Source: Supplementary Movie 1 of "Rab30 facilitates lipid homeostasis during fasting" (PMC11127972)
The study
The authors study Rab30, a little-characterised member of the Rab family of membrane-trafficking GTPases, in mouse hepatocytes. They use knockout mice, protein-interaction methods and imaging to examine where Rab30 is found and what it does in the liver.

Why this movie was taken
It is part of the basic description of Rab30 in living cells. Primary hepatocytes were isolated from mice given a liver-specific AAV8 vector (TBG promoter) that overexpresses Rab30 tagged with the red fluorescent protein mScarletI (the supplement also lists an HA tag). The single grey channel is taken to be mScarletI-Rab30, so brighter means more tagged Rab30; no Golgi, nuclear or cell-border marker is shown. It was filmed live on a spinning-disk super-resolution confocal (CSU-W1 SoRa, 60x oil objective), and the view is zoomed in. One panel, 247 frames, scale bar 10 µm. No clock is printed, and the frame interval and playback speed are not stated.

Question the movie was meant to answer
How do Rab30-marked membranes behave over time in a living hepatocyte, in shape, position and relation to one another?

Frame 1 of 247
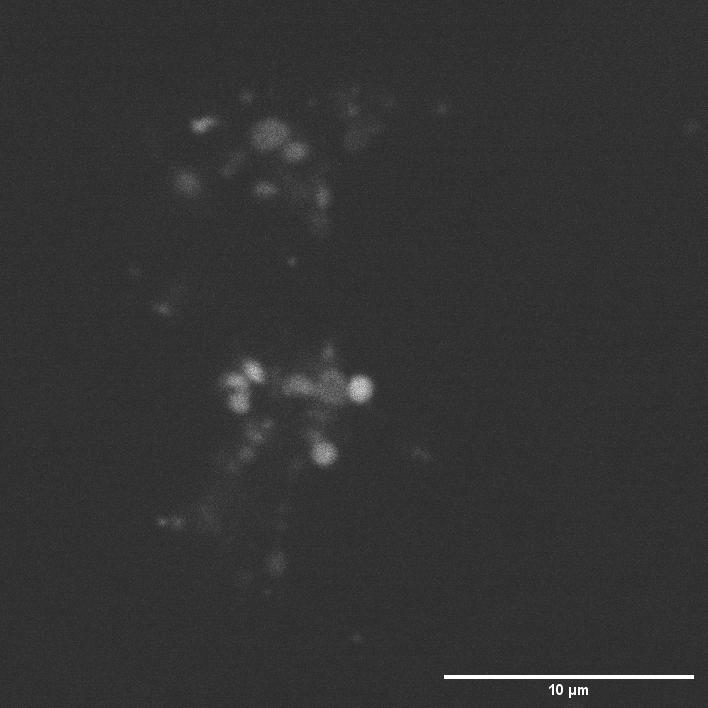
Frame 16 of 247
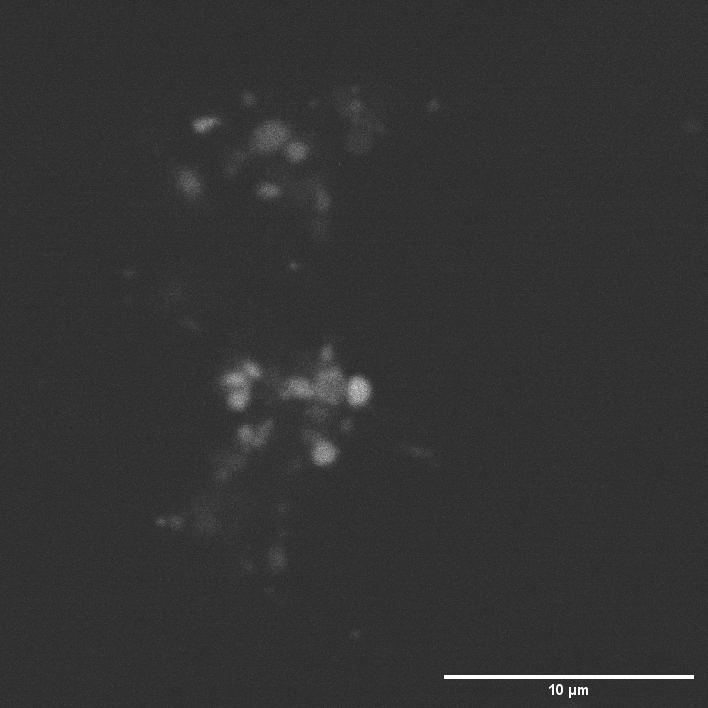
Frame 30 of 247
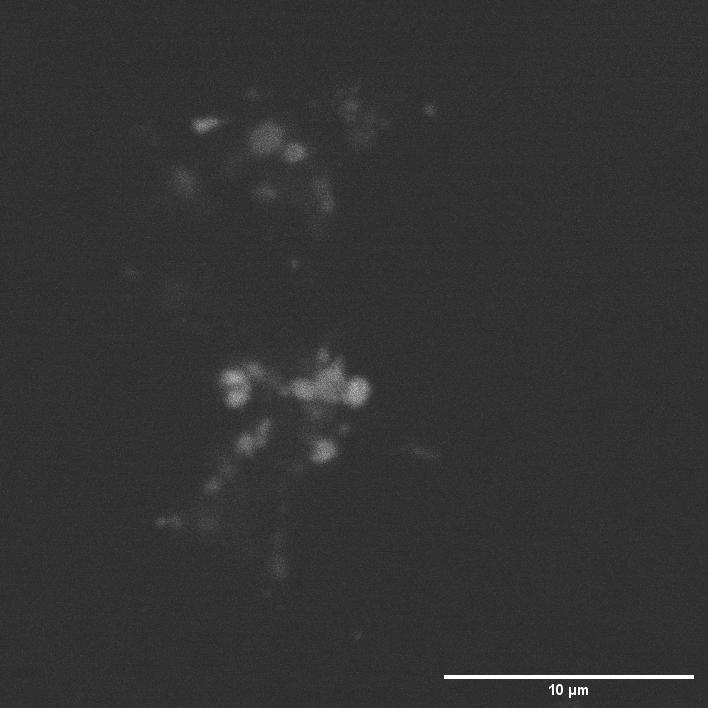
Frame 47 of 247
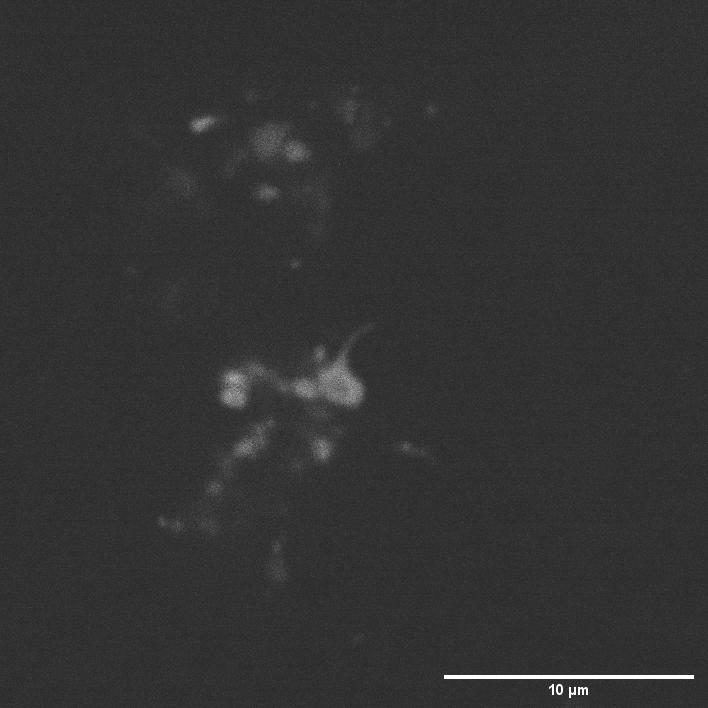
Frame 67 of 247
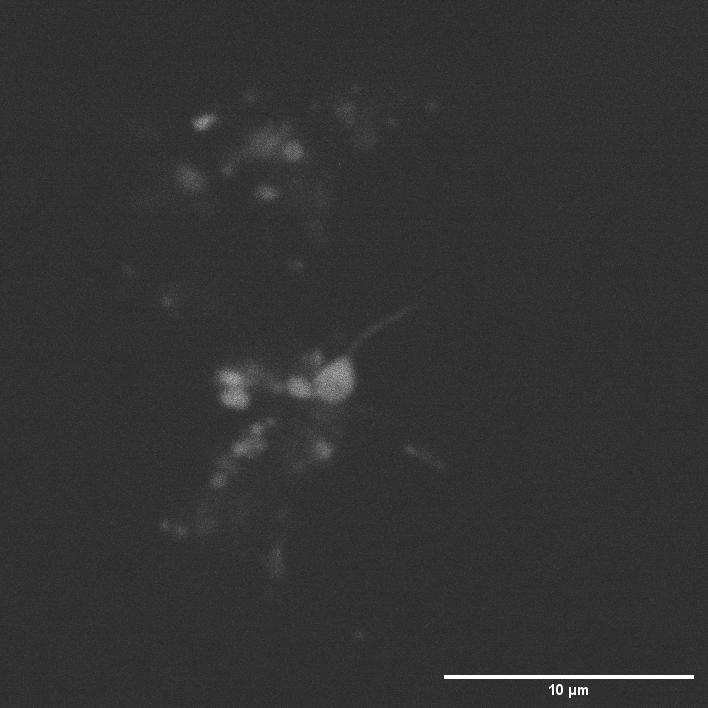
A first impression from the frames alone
Apparent fusion and tubule growth start together in the same organelle. Seen: the short projection appears around frames 29-36 as the cleft to the bright neighbour starts to fade. The tubule then lengthens through frames 43-67 while the two bodies become one teardrop. Established: fusing two spheres while roughly conserving volume leaves spare membrane area. Inference: the fusion may supply the membrane, or lower the tension, that lets a motor draw a tubule, so the tubule would act as a surface-area outlet. It is one event, so coincidence is possible.

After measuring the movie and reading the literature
Two Rab30 bodies merge as a tubule sprouts
In one living mouse liver cell, a Rab30-coated body sprouted a thin tubule at about the time it joined its bright neighbour, but this happened once, and three of the four sprouts seen in the movie came without any merging.

The test that would settle this cannot be run: no lumenal dye, motor marker or tension probe was imaged, and there is one event. What can be checked is whether two bodies joined and a tubule sprouted at about the same time. They did.

A large, dim Rab30 body begins the movie touching a small, bright one. By about frame 60 there is a single teardrop with a tubule about 3.5 µm long at its tip. The neighbour dims while the body brightens and their sum stays within about 10%. Over the key frames the neighbour loses 17% and the body gains 14%; none of eight control bodies gains more than 3%. The joined outline is not seen to separate again. I take membrane merging as about 80% likely, still inferred.

Timing is softer. The tubule's first signal breaks at frame 25.5. Best-fit breaks put the exchange at frames 25-27.5, but 4-10% of control windows break as sharply, and three controls dim without merging. A simple threshold finds the tubule at frame 27 and contact change at 33-34. So the tubule starts with the merge or up to about 1.4 s before it is detectable. Fast extension follows the opening of the bridge.

Does merging cause sprouting? The counts speak against a general rule. Of four projection starts noted in this movie, one accompanies merging; the others are the same body drawn to a point again at about frames 158-170, a tail on a large upper body, and a projection from an isolated bright spot. Of two merge-like events, one has a tubule; the other, in Movie 3, is saturated and unproven. The body was irregular from the first frame, so it already had membrane to spare, and my area estimate fits either view. Help from merging in this one event is about 20% likely; a shared pull or coincidence is likelier.

The source paper shows this event in Fig. 2e as a putative membrane protraction; the passages I read do not mention the merging neighbour. The idea itself is in print: PMC4394477 calculates that fusing endosomes should grow an external tubule and shows such tubules by electron microscopy. What remains is one live example with good timing. The next step is counting: merges against matched touching pairs, with a lumenal dye.

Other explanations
1. Spare-area or tension outlet (about 20%). For: timing; idealised spheres give 1.6 µm² spare area against 0.7-2.2 µm² for a 3.5 µm tubule of 60-200 nm assumed width. Against: the observed merged radius, 0.86 µm, fits area conservation (0.865) better than volume conservation (0.79), so the budget does not show spare area; sprouting occurs without merging.

2. Common cause (about 30%): one pull or rotation reshapes the body, presses it to the neighbour and draws the tubule. For: the upper right lobe is changing from frame 10. Against: the tubule does not point along the contact axis. Untested.

3. Coincidence (about 45%). For: four projection starts in 247 frames, three without merging; the pair was chosen after the fact. Against: close timing.

4. Overlap or focus change without membrane merging (about 20%, overlapping with the above). For: 3 of 8 control bodies dim 13-28% in the same frames; no lumenal marker. Against: no control brightens like the body, and the outline stays single.

5. A pre-existing tubule coming into focus (under 5%). Against: its tip advances steadily from the body.

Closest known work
Nearest: PMC4394477 (opened by keyword). It calculates that two fusing spherical endosomes should give a larger sphere with an external tubule, and by EM reports external 40 nm tubules on fused multivesicular endosomes, with fusion-blocked NEM cells as controls. Same: fusion followed by tubule as an outlet for membrane geometry. Differs: 100-240 nm organelles, fixed, no live timing, not Rab30. Left as new: one live, 0.2 s example of merging and sprouting in micrometre Rab30 bodies, without proof of cause.

PMC9203271 (opened by keyword): osmotic shrinkage of macropinosomes helps tubules form. Differs: shrinkage, not fusion.

PMC9359993 (opened by keyword): kiss-and-run of Rab vesicles on sorting endosomes, some tubules pinching off. Differs: transient contacts.

Not opened, search openings only: PMC5094852, PMC9813115 (granule homotypic fusion); PMC4714835 (Rab30 on autophagosomes).

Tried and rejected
- Bleaching as the cause of the neighbour's fade: regional total falls only about 6% by frame 49.
- Duplicate frames, clipping: none.
- Fade alone as proof of fusion: rejected, controls dim too.
- My earlier reliance on sharp matching breaks: weakened, since 4-10% of control windows break as sharply.
- A field-wide focus step at frame 25: upper and lower regions break at frames 12.5 and 19 instead, but slower drift is present.
- Area budget as proof: rejected.
- Left small body as a second merge: rejected; its cleft stays at 0.60-0.77 of the lower peak from frame 58 to 247. It is a lasting contact, not a merge.
- Automatic tip length after frame 58: fails at the threshold, so not used.

